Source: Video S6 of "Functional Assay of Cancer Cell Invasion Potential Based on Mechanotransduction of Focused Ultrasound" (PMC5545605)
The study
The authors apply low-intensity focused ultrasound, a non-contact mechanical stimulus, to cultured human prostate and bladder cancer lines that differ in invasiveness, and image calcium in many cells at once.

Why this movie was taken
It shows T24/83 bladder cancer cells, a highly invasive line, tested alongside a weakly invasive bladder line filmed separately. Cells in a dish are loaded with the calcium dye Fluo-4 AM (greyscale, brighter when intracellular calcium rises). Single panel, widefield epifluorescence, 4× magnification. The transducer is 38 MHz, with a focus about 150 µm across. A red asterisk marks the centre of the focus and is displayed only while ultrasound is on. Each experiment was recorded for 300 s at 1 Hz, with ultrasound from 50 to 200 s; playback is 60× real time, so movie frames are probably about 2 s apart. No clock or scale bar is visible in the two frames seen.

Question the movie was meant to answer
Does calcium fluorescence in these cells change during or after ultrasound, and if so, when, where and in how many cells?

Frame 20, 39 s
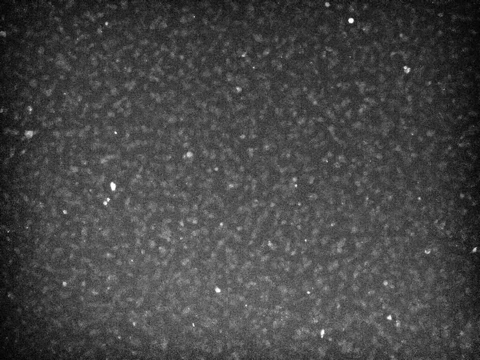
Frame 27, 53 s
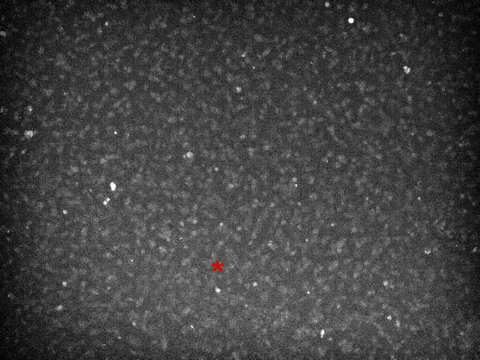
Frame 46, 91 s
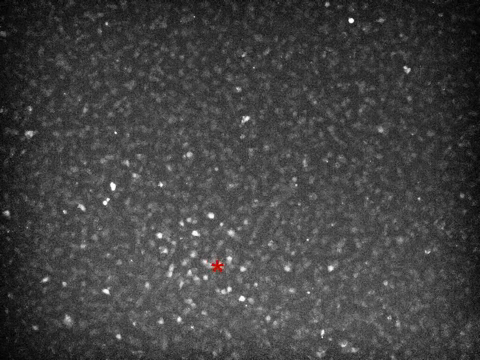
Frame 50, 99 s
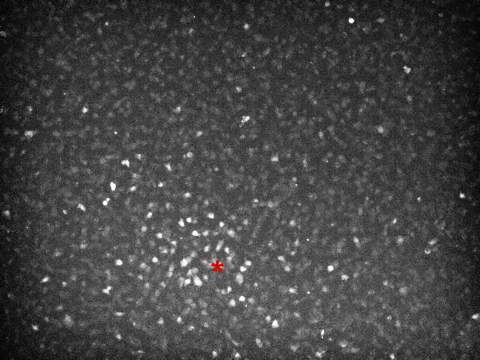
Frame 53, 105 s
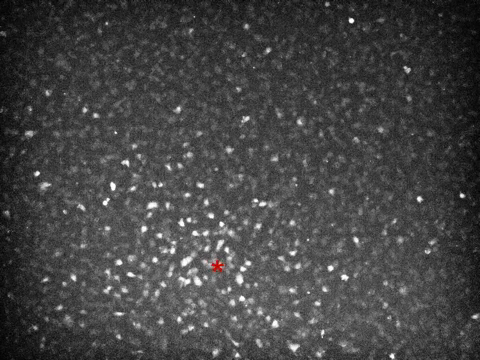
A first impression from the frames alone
A bright cell-sized body beside the focus loses its Fluo-4 signal after ultrasound starts and before its neighbours respond; it may be a leaking cell that triggers the response. Seen: the body is very bright at 43 s, smaller and dimmer at 51 to 59 s, faint at 67 s and near background by 77 s. It never recovers. The other steady bright bodies do not do this. The first responder, a cell next to it, starts at 49 to 51 s, and the first group at the focus lights at 71 to 79 s, so the loss spans the unexplained 22 to 30 s delay. Known: a permeabilised cell loses both dye and ATP. Inference: leakage from one fragile cell in or near the beam, rather than mechanosensing by healthy cells, could supply the first messenger. Against this, the notes record slow dimming before ultrasound, and the body may simply have been pushed out of focus or detached. It is a single case.

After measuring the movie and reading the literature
Fading bright spot: no sign of ultrasound-triggered leakage
A very bright spot near the ultrasound focus does fade, but it was already fading before the ultrasound came on and six far-away bright spots also faded, so one fading spot gives no good evidence that a leaking cell starts the calcium wave, although that cannot be ruled out from this movie.

The causal claim, that a fragile dye-filled cell was opened by ultrasound and its contents started the T24/83 calcium wave, could not be tested: there is no membrane-integrity dye, ATP reporter or z-stack. What can be measured does not support it.

The fading is real in this one body, 85 um from the asterisk and just outside the nominal focus. Its display is clipped for about 40 s, hiding the early fall. A fit ignoring clipped pixels gives volume 689 at 24 s, 564 at 43 s, 492 at onset and 254 at 73 s: about 29% was lost before ultrasound. The best break is at 34-42 s, but one at onset fits nearly as well in log, and the fall steepens at 57-65 s. A small effect of ultrasound is therefore not excluded.

Fading is not unique to it. Seven of 29 very bright bodies fade permanently; six are 578-919 um from the focus. One at 919 um falls from 90 to 50% in 19 s, against 18 s here. Against this reading, the body is the only near-focus fader and the only one of seven to pass half after onset. A spontaneous calcium elevation recovering is the simplest explanation, but that is inference; dye loss from a cell dying on its own would look alike. Its final level is at the 99th percentile locally, not below its neighbours.

The wave does not visibly start at the body. The first four credible responders, at 71-79 s, are 89-186 um from it and each is nearer the asterisk, the first only marginally; a cell 18 um from it responds at 87 s. A fit to 144 cells cannot distinguish the two origins.

The 'first responder' at 51 s is probably debris shifted by the beam. It brightens as a spot six pixels away darkens, but the reversal after offset is incomplete, so this is likely rather than shown. A second object steps sideways at onset and its displaced position clears at offset. The authors name debris movement as a source of false positives in other experiments.

In DU-145 a wave occurs with none of eight nearby bright bodies fading, although its delay is shorter. In PC-3 one clump vanishes abruptly at onset, best read as displacement.

The paper shows the body without comment in Fig 4A and plots pre-stimulus events. Follow-up work ties the PC-3 wave to extracellular ATP and PANX1, and injured cells can start such waves. Leakage is possible in principle; this single spot is not evidence for it, and nothing new is established.

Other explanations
1) Ultrasound-permeabilised cell that triggers the wave (about 6%). For: near the focus, fades before the wave, some steepening after onset; injured cells release ATP that drives calcium waves (PMC2857883); apyrase, suramin and PPADS abolish the PC-3 response (PMC7325310). Against: fall under way before ultrasound; 6 distant faders; earliest responders not nearest it; DU-145 wave with 0 of 8 near bodies fading; peak pressure 394 kPa, mechanical index 0.02.
2) Dying cell losing dye without ultrasound (about 15%). For: permanent. Against, weakly: residual signal is high for its surroundings. Not excluded.
3) Pushed out of focus or detached (about 6%). For: at onset other objects move, e.g. (241,269)->(241,272), which steps back at 199-203 s, and a rod that does not return. Against: gradual fall; fitted widths change little (1.8 to 2.0-2.3 and 1.3 to 1.2-1.3 px).
4) Bleaching, lamp or codec (about 3%). Steady bodies b1, b2, b10 argue against; the field dims about 6% around onset and the file is compressed, with refresh jumps near frames 91 and 127, so individual frame steps are not trustworthy.

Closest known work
Nearest: PMC7325310 (opened): focused-ultrasound responses in PC-3 abolished by apyrase, suramin and PPADS; ATP release through PANX1. Same: extracellular ATP as messenger. Differs: regulated channel, no leaking cell, PC-3 not T24/83; because all responses were abolished, it does not by itself exclude an ATP source in an injured cell. PMC5545605 (source, opened): same movie, pre-stimulus events and debris false positives shown in general. PMC2857883 (opened by keyword): scraped A549 and PC3 monolayers release ATP and drive Fluo-4 waves; deliberate injury, no ultrasound. PMC5539529 (abstract only): radiation force and streaming move particles. Left as new: nothing established.

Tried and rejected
Raw peak tracking: clipped, replaced by censored fit and fixed-level area. Slope break at onset: not preferred but not excluded. Wave-origin fit: uninformative (correlations 0.28 v 0.29). First responder list used a stricter smoothing and window and missed early cells, giving 81 s as the first; the a check list (71 s) replaces it. That list is restricted to 200 um round the asterisk, which favours the asterisk, so the 17 of 21 real responders by 87 s that lie nearer the asterisk are weak evidence. The a check dropper count missed the body itself (39% against a 40% threshold); replaced by the 7 of 29 count, which uses a different brightness cut. My earlier statement that the displaced objects toggle back at offset was too strong: only the (241,272) position clearly does; its partner (241,269) began recovering at frames 89-92, before offset, near a codec refresh. Wave delay differs between movies (first near-focus rise about 59-61 s in DU-145 and PC-3, excluding onset steps; 71 s here), so the reader's 'same delay without such a body' test was not met by those movies.

